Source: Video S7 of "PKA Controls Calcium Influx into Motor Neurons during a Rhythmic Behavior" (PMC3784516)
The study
The authors examine the defecation motor program, a repeating behaviour made up of body wall and enteric muscle contractions. They alter cAMP/PKA signalling and voltage-gated calcium channels, and test the effects on the GABAergic neurons that control the enteric muscles and on the behaviour.

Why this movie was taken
It is one of the recordings from unc-2 mutants, which lack the α1 subunit of a P/Q-type voltage-gated calcium channel. Strain: unc-13(s69); vjIs58; unc-2(lj1), young adult. The unc-13 mutation is there to immobilise the worm; the defecation program continues. vjIs58 expresses the calcium sensor GCaMP3 (green, brighter when calcium rises) in the AVL and DVB neurons; DVB is in the tail region, AVL in the head. Single panel, live worm on agarose with food, left side towards the objective, fluorescence microscope, 40× oil objective. About 4 frames per second; printed clock runs from 1:10.262 to 1:25.334, about 15 s. No scale bar; no structures labelled.

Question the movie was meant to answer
In an unc-2 mutant, does GCaMP3 signal in the synaptic region of DVB change during a defecation cycle, and how does any change relate in time to visible tail movements?

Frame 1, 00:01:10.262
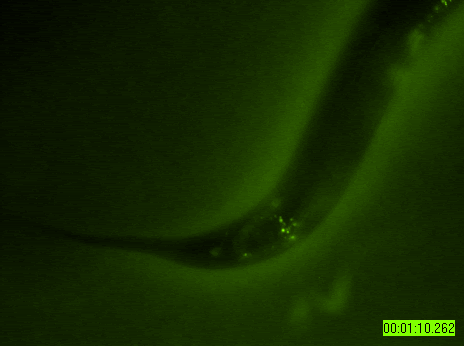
The system is the motor circuit that empties the worm's gut. Roughly every 50 s, a calcium rise in the intestine starts the cycle. Posterior body wall muscles contract first, then anterior ones, and a few seconds after the first contraction the enteric muscles expel gut contents. From other work, the intestine releases the peptide NLP-40, which activates AEX-2, a G protein-coupled receptor on AVL and DVB; these neurons fire calcium spikes and release GABA, which here excites the enteric muscles through EXP-1 (PMC9120479). PKA probably promotes this neuronal step.

This worm lacks UNC-2, so the test is whether DVB can still raise synaptic calcium without that channel. The unc-13 background nearly paralyses the worm but spares expulsion: the study's own control (Video S1, UNC-2 intact) spikes in DVB about 6 s after contraction begins and expels about 0.7 s later. Expulsion therefore remains a usable readout, and that control sets the timing to expect.

The tail now appears relaxed, extended to its thin tip, though one frame cannot establish the cycle phase. GCaMP3 shows no strong glow along a DVB process, consistent with low calcium between activations. A faint rounded body toward the tail tip may be the DVB soma. The sharp puncta near the end of the gut are probably autofluorescent gut granules, though some could be DVB varicosities; only a calcium-like change would help separate them.

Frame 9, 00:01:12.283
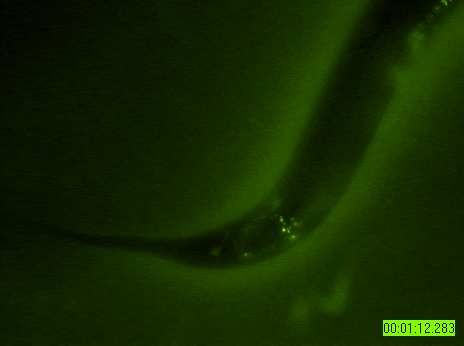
The defecation circuit stays in its quiet phase over these two seconds. DVB shows no sustained rise in GCaMP3 signal, either in the probable soma toward the tail tip or around the end of the gut, where its synapses onto the enteric muscles are expected. The posterior body wall muscles do not visibly shorten the tail either. Its outline and bend are nearly unchanged, and the small differences at the thin tip are too slight and variable to count as the start of a contraction.

This gives a useful baseline but does not yet test the need for UNC-2: without a motor step, DVB probably has not received its intestinal NLP-40 signal. The steady puncta fit autofluorescent gut granules, but resting varicosities would also look steady, so their identity remains open. The slightly crisper soma outline is better explained by focus than by calcium.

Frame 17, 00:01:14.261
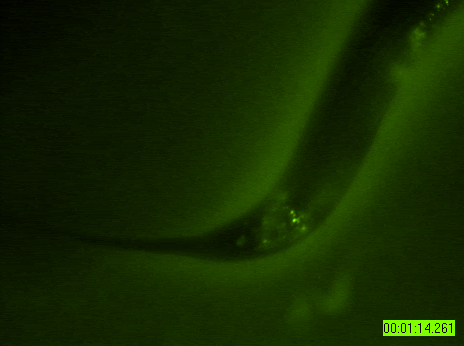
The posterior body wall muscles have begun to contract, probably marking the start of a defecation cycle. The tail holds still until about 1:13.5, then over the next three quarters of a second the probable DVB soma is pulled headward, farther than the puncta ahead of it, so the tissue between them shortens by about a fifth. Such local compression fits contraction better than drift of the whole worm.

From other work, this step needs no neuron: the calcium rise in the intestine makes it export protons through PBO-4, and these open PBO-5/PBO-6 channels on the muscle (PMC4657007). That explains why it survives unc-13 loss, and it suggests that the intestinal pacemaker works without UNC-2.

DVB shows no convincing GCaMP3 rise yet: the soma stays dim, and the slightly stronger haze behind the puncta could come from tissue crowding or changing focus. In the study's control with UNC-2 intact, DVB spikes about 6 s after contraction begins, which would be near 1:19.5 here, so its silence now does not show a defect.

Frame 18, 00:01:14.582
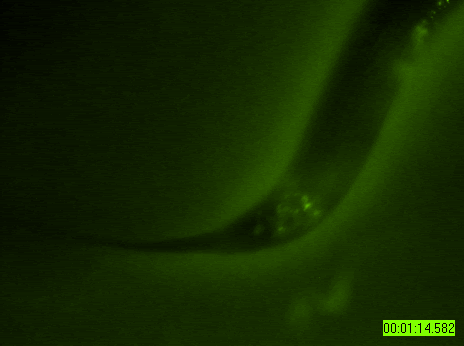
The posterior body wall muscles are still shortening, and the contraction now pulls the tail headward as nearly one unit. In about a third of a second the probable DVB soma and the puncta around the end of the gut move by similar amounts, so the gap between them barely changes. The gut granules farther forward hardly move, which places the new shortening, roughly 8% of that stretch, in the body wall ahead of the rectum. Material outside the worm stays put, ruling out stage drift and strengthening the case for a posterior body contraction.

DVB still shows no GCaMP3 rise. Its soma is as dim or dimmer, and the puncta look smeared and less sharp, as expected of tissue moving during the exposure. This is probably still the proton-driven muscle step, about one second in and ahead of the wild-type time for DVB activation, so the need for UNC-2 remains untested.

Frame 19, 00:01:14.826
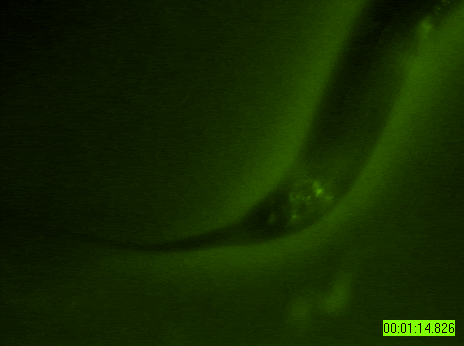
The posterior contraction is still building and now draws on body ahead of the hindgut region. In a quarter of a second, the probable DVB soma and the puncta around the end of the gut again travel headward together, with their spacing almost unchanged. The gut granules farther forward, nearly still in the last interval, now move the same way by roughly half as much. The stretch between them shortens by about another 5%, a rate close to before, while material outside the worm stays put. The body wall muscles are therefore still shortening this segment, and muscle farther forward is probably beginning to pull too. This could be the posterior contraction spreading; the separate anterior step is not in view.

DVB remains without a GCaMP3 rise. Its soma stays dim and the puncta hold their pattern without brightening, so large tissue movement alone does not produce a false calcium signal here. At a little over one second into the contraction, that silence is still expected.

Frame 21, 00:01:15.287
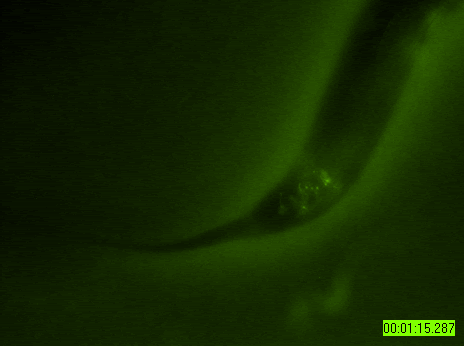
The posterior body wall muscles are still pulling the tail headward, but the contraction is slowing toward its peak. The probable DVB soma and the puncta around the end of the gut advance together, and more than half of their travel falls in the first half of this 0.46 s interval. The gut granules farther forward, though blurred and leaving the view, now shift by roughly as much, so little new shortening occurs between them and the hindgut. Probably the muscle here is nearly fully shortened, and the remaining pull comes from farther forward.

DVB still shows no convincing GCaMP3 rise. The puncta and a faint thread leading from the soma, possibly a DVB neurite, become crisper as movement slows, without a matching gain in soma or surrounding signal; reduced motion blur explains this better than calcium entry. At about 1.8 s after onset, DVB's silence is still expected, leaving the role of UNC-2 untested.

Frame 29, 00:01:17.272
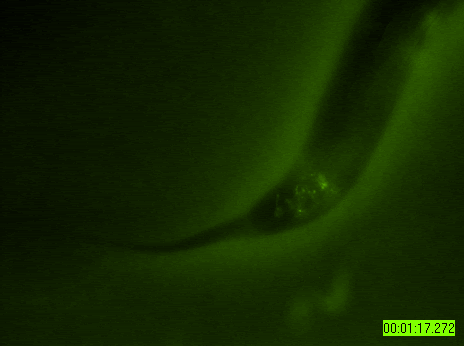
The posterior body wall muscles reach peak shortening by about 1:15.5, hold it for nearly a second, then begin to relax. The probable DVB soma and the puncta around the end of the gut stay in place until about 1:16.3, then drift slowly and together tailward, their spacing unchanged. This return is small compared with the headward pull, so most of the shortening remains. Probably the proton drive on the muscle is fading and the stretched cuticle is pulling the tail back.

DVB still shows no GCaMP3 rise. The soma remains dim, its thin process stays faint and steady through the plateau, and the puncta keep their pattern. At roughly 3.8 s after onset this silence is still expected: in the study's control with UNC-2 intact, DVB spikes about 6 s after contraction begins. No sharp twitch of the hindgut suggests enteric muscle contraction either, so the neuronal step has probably not yet been reached, and the need for UNC-2 remains untested.

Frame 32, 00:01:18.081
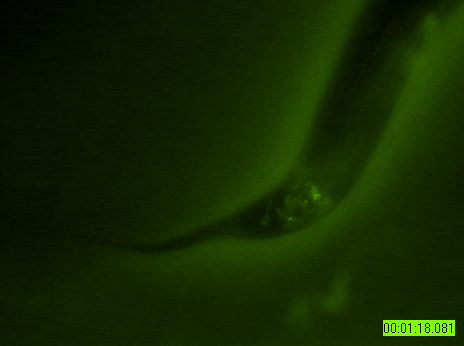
The posterior body wall muscles are now clearly relaxing, and the tail region is lengthening again. The probable DVB soma and the puncta around the end of the gut move steadily tailward, faster after about 1:17.5 than just before it. The soma travels farther, so the gap compressed at contraction onset reopens by nearly a tenth. The abrupt shoulder where the body narrows into the tail also smooths toward a taper, as expected when bunched tissue stretches out. Elastic recoil of the cuticle and internal pressure probably drive this return as the muscle loses tension.

DVB still shows no convincing GCaMP3 rise. Its thin process is visible but no brighter than during the plateau, the soma stays dim, and the puncta do not brighten together. About 4.5 s after onset, DVB is not yet late: in the study's control the spike comes about 6 s after contraction begins, during the same relaxing phase. This quiet process instead gives a reference for whatever follows.

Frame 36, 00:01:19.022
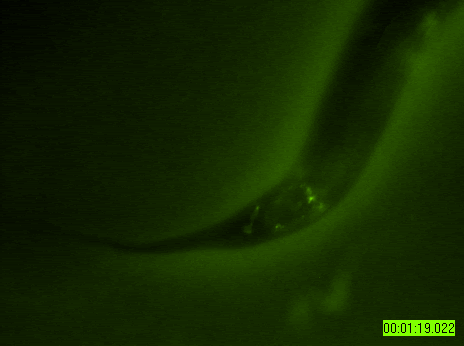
DVB now fires. Its process, which runs from the probable soma toward the ventral side of the hindgut, was faint and steady until about 1:18.55, then brightens abruptly by 1:18.8 and further by 1:19.0, to roughly three times its earlier signal. The far end is brightest, with only a small rise in the soma. This is the place, and nearly the time, at which DVB's synaptic region lights up in the study's control with UNC-2 intact: here about 5.2 s after contraction onset, there about 6 s. The likely meaning is that the intestinal signal has reached DVB and calcium is entering its synaptic region without UNC-2. Tissue turning into focus could add to the brightness, but material outside the worm keeps the same sharpness and the soma does not become comparably brighter, so calcium is the better reading.

The posterior body wall muscles keep relaxing meanwhile, and the strongest re-extension is around the rectum and tail. The probable soma moves tailward while the bright puncta ahead of it move far less, so the gap between them lengthens by about a quarter. The tail is probably recoiling and pulling the compressed hindgut region open. No abrupt squeeze or expulsion is visible yet, so the neuronal signal precedes any enteric muscle response.

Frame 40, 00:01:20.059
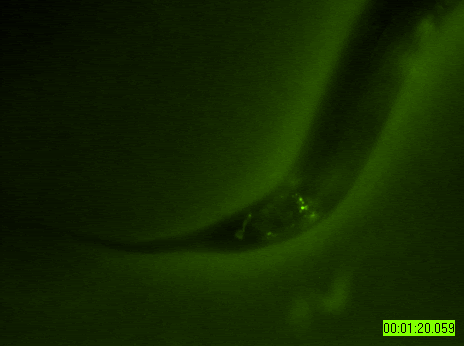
The enteric muscles contract and the worm probably expels gut contents, just after DVB began to fire. By 1:19.25 the hindgut twitches: the probable DVB soma and process jerk headward, the bright puncta smear out, and the soma-to-puncta gap shortens by roughly 15% by 1:19.5, then reopens by 1:20.06. Dark material bulges from the ventral side behind the hindgut at 1:19.25 and 1:19.5. The study's control shows a larger dark plume at the same site during expulsion, so this is most likely gut contents leaving through the anus, although the amount looks small.

The DVB process keeps brightening into the twitch, peaks near 1:19.5 at about four times its signal before firing, and is already declining by 1:20.06. The soma rises only slightly. At 1:19.25 the soma lies almost where it did at 1:18.55, yet the process is about four times brighter, so position in the field does not explain the change; local tilting of the tissue could still contribute.

The order is the biology: DVB calcium begins to rise about half a second before the twitch, which fits DVB releasing GABA to excite the enteric muscles. The twitch comes about 5.8 s after contraction onset, against about 6.8 s in the control, so it is not late. In this cycle, the loss of UNC-2 has not stopped DVB from raising synaptic calcium, nor the enteric muscles from responding. Another channel, possibly EGL-19, probably carries or supports this entry.

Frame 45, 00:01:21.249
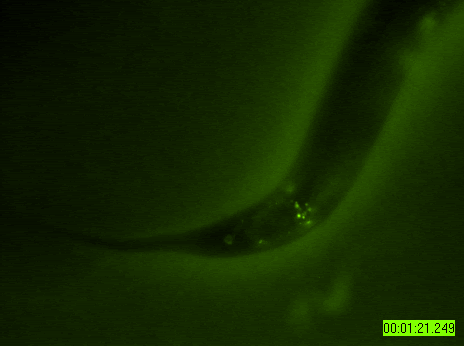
DVB is returning to rest: calcium in its synaptic region falls back after expulsion. The process dims smoothly from 1:20.06, passes below half of its peak rise by about 1:20.5, and is near its earlier faint level by 1:21.0. Including the rise, it stayed above half its peak for about one and a half seconds. Such an abrupt rise and gradual decay fits a single calcium spike, read through the slower sensor. Material outside the worm keeps the same sharpness throughout, which argues against focus drift; the process had been faintly visible during the contraction too, so a changing tissue angle may contribute to the final fading. The soma stays dim but distinct as a faint ring.

The body wall and hindgut tissue keep recoiling, but ever more slowly, and the twitch does not recur. The probable soma travels tailward mostly before about 1:20.6, then creeps. The puncta follow less far, so the gap reopens by roughly 9%, probably as passive stretch after the muscles lose tension. Additional puncta emerge in the cluster without a collective surge, as expected of gut granules coming into view rather than of an active neuron.

One spike was followed by one twitch, so this cycle looks complete despite the missing UNC-2.

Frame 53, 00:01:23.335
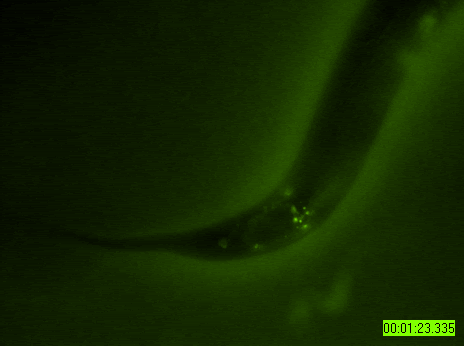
The tail is finishing its relaxation and then rests, and DVB rests with it. The probable soma creeps tailward until about 1:22.1, slightly farther than the puncta, so the gap between them opens by only about 2%. It then holds its position for about a second. Such a decelerating return fits passive recoil of cuticle and tissue, with the muscles no longer pulling.

This stillness gives a clean view of DVB after its spike. The soma stays dim, the process remains at the edge of visibility, and the puncta keep their pattern without brightening together. Those puncta have held through contraction, the DVB spike, twitch and rest, which strengthens the autofluorescent granule reading: varicosities of the firing neuron should have brightened with its process.

About 10 s after onset there is no second DVB rise. The neuron fired once in this cycle and fell silent, consistent with one intestinal signal driving one spike, and with UNC-2 not being essential for it here.

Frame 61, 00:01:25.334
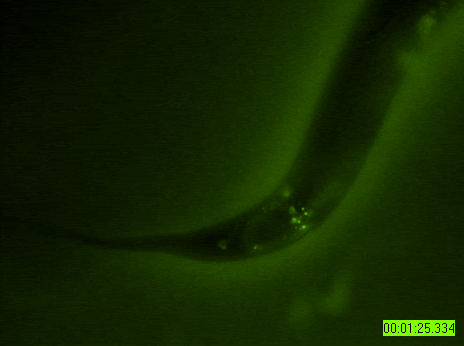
The tail stays relaxed and DVB stays quiet through the end of the recording, about 12 s after contraction onset. The probable soma and the puncta around the end of the gut hold their positions and spacing, so the body wall has finished recoiling and no second contraction or twitch follows.

The DVB process appears faintly around 1:24.3, then is nearly lost again by 1:25. Its soma does not brighten with it, the puncta pattern changes reversibly, and material outside the worm sharpens at the same time, so a focus shift explains this rather than calcium. The contrast with the earlier event is useful: around 1:19.5 the process became several times brighter than in this episode while the outside material did not sharpen at all, so focus drift cannot account for that spike.

The cycle therefore ran its posterior contraction, a single DVB calcium spike and a probable expulsion without UNC-2, then returned to quiet. UNC-2 is not strictly required for DVB to fire in this cycle. Whether its loss makes the spike smaller, or makes it fail in other cycles, needs more cycles and matched controls.

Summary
The intestine paces gut emptying. Its calcium rise triggers proton-driven posterior body contraction, then NLP-40 activates AVL and DVB, whose GABA excites the enteric muscles (known from other work; PMC4657007, PMC9120479). Here the tail rested until about 1:13.5, then the posterior body wall muscles pulled the hindgut region headward. They peaked near 1:15.5, held for almost a second, and relaxed. This muscle step needs neither UNC-2 nor normal UNC-13-dependent release, so the intestinal pacemaker was probably working.

About 5.2 s after contraction onset, DVB fired. GCaMP3 in its process, brightest at the far end near the ventral hindgut, rose abruptly between 1:18.55 and 1:18.8, peaked near 1:19.5 at about four times its earlier signal, and was back near that level by 1:21.0. The soma changed little. The hindgut twitched at about 1:19.25, half a second after the rise began, and dark material bulged from the ventral side, most likely expelled gut contents. The tail settled by about 1:22.1 and stayed quiet to 1:25.33. The bright puncta kept their pattern, as gut granules would.

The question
Yes: in this unc-2 mutant cycle the synaptic region of DVB shows a clear GCaMP3 transient, late in the relaxation from the posterior contraction and just before the enteric twitch (compare 1:18.081, 1:19.022, 1:20.059 and 1:21.249). The study's control with UNC-2 intact (Video S1) shows the same order at the same site: spike about 6 s and expulsion about 6.8 s after contraction onset. So neither the spike nor the twitch is late here. Focus drift does not explain the transient, because material outside the worm kept its sharpness; tissue tilt could add to it. UNC-2 is therefore not strictly required for DVB to fire or for the enteric muscles to respond. Whether the spike is weaker than normal cannot be read from this movie, since display scaling and focus differ between recordings. One cycle also cannot give a success rate.

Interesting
1. DVB fired without UNC-2. EGL-19 may carry the remaining calcium: in AVL, action potentials are compromised in *unc-2*, much more so in *egl-19; unc-2*, and that double mutant lacks expulsion (PMC9120479). Confidence is high in the transient, low on the channel in DVB. Test: image DVB in *egl-19*, *unc-2* and the double mutant with a calcium-insensitive red marker.

2. UNC-2 may make the spike reliable rather than possible. In Video S8, apparently the same worm about two minutes later, the DVB process brightens about 5 s after contraction onset but roughly half as much, with no twitch or plume. This suggests a threshold of DVB output for expulsion. Confidence is moderate, because image scaling may differ. Test: record many cycles per worm and plot spike size against expulsion.

3. The tail recoiled slowly in stages, and the soma and puncta ended slightly headward of their starting positions. Residual muscle tone, altered gut filling after expulsion or friction could explain this. Confidence is moderate in the displacement, low on cause. Test: track successive cycles in the control and *unc-2* strains alongside body wall muscle calcium.

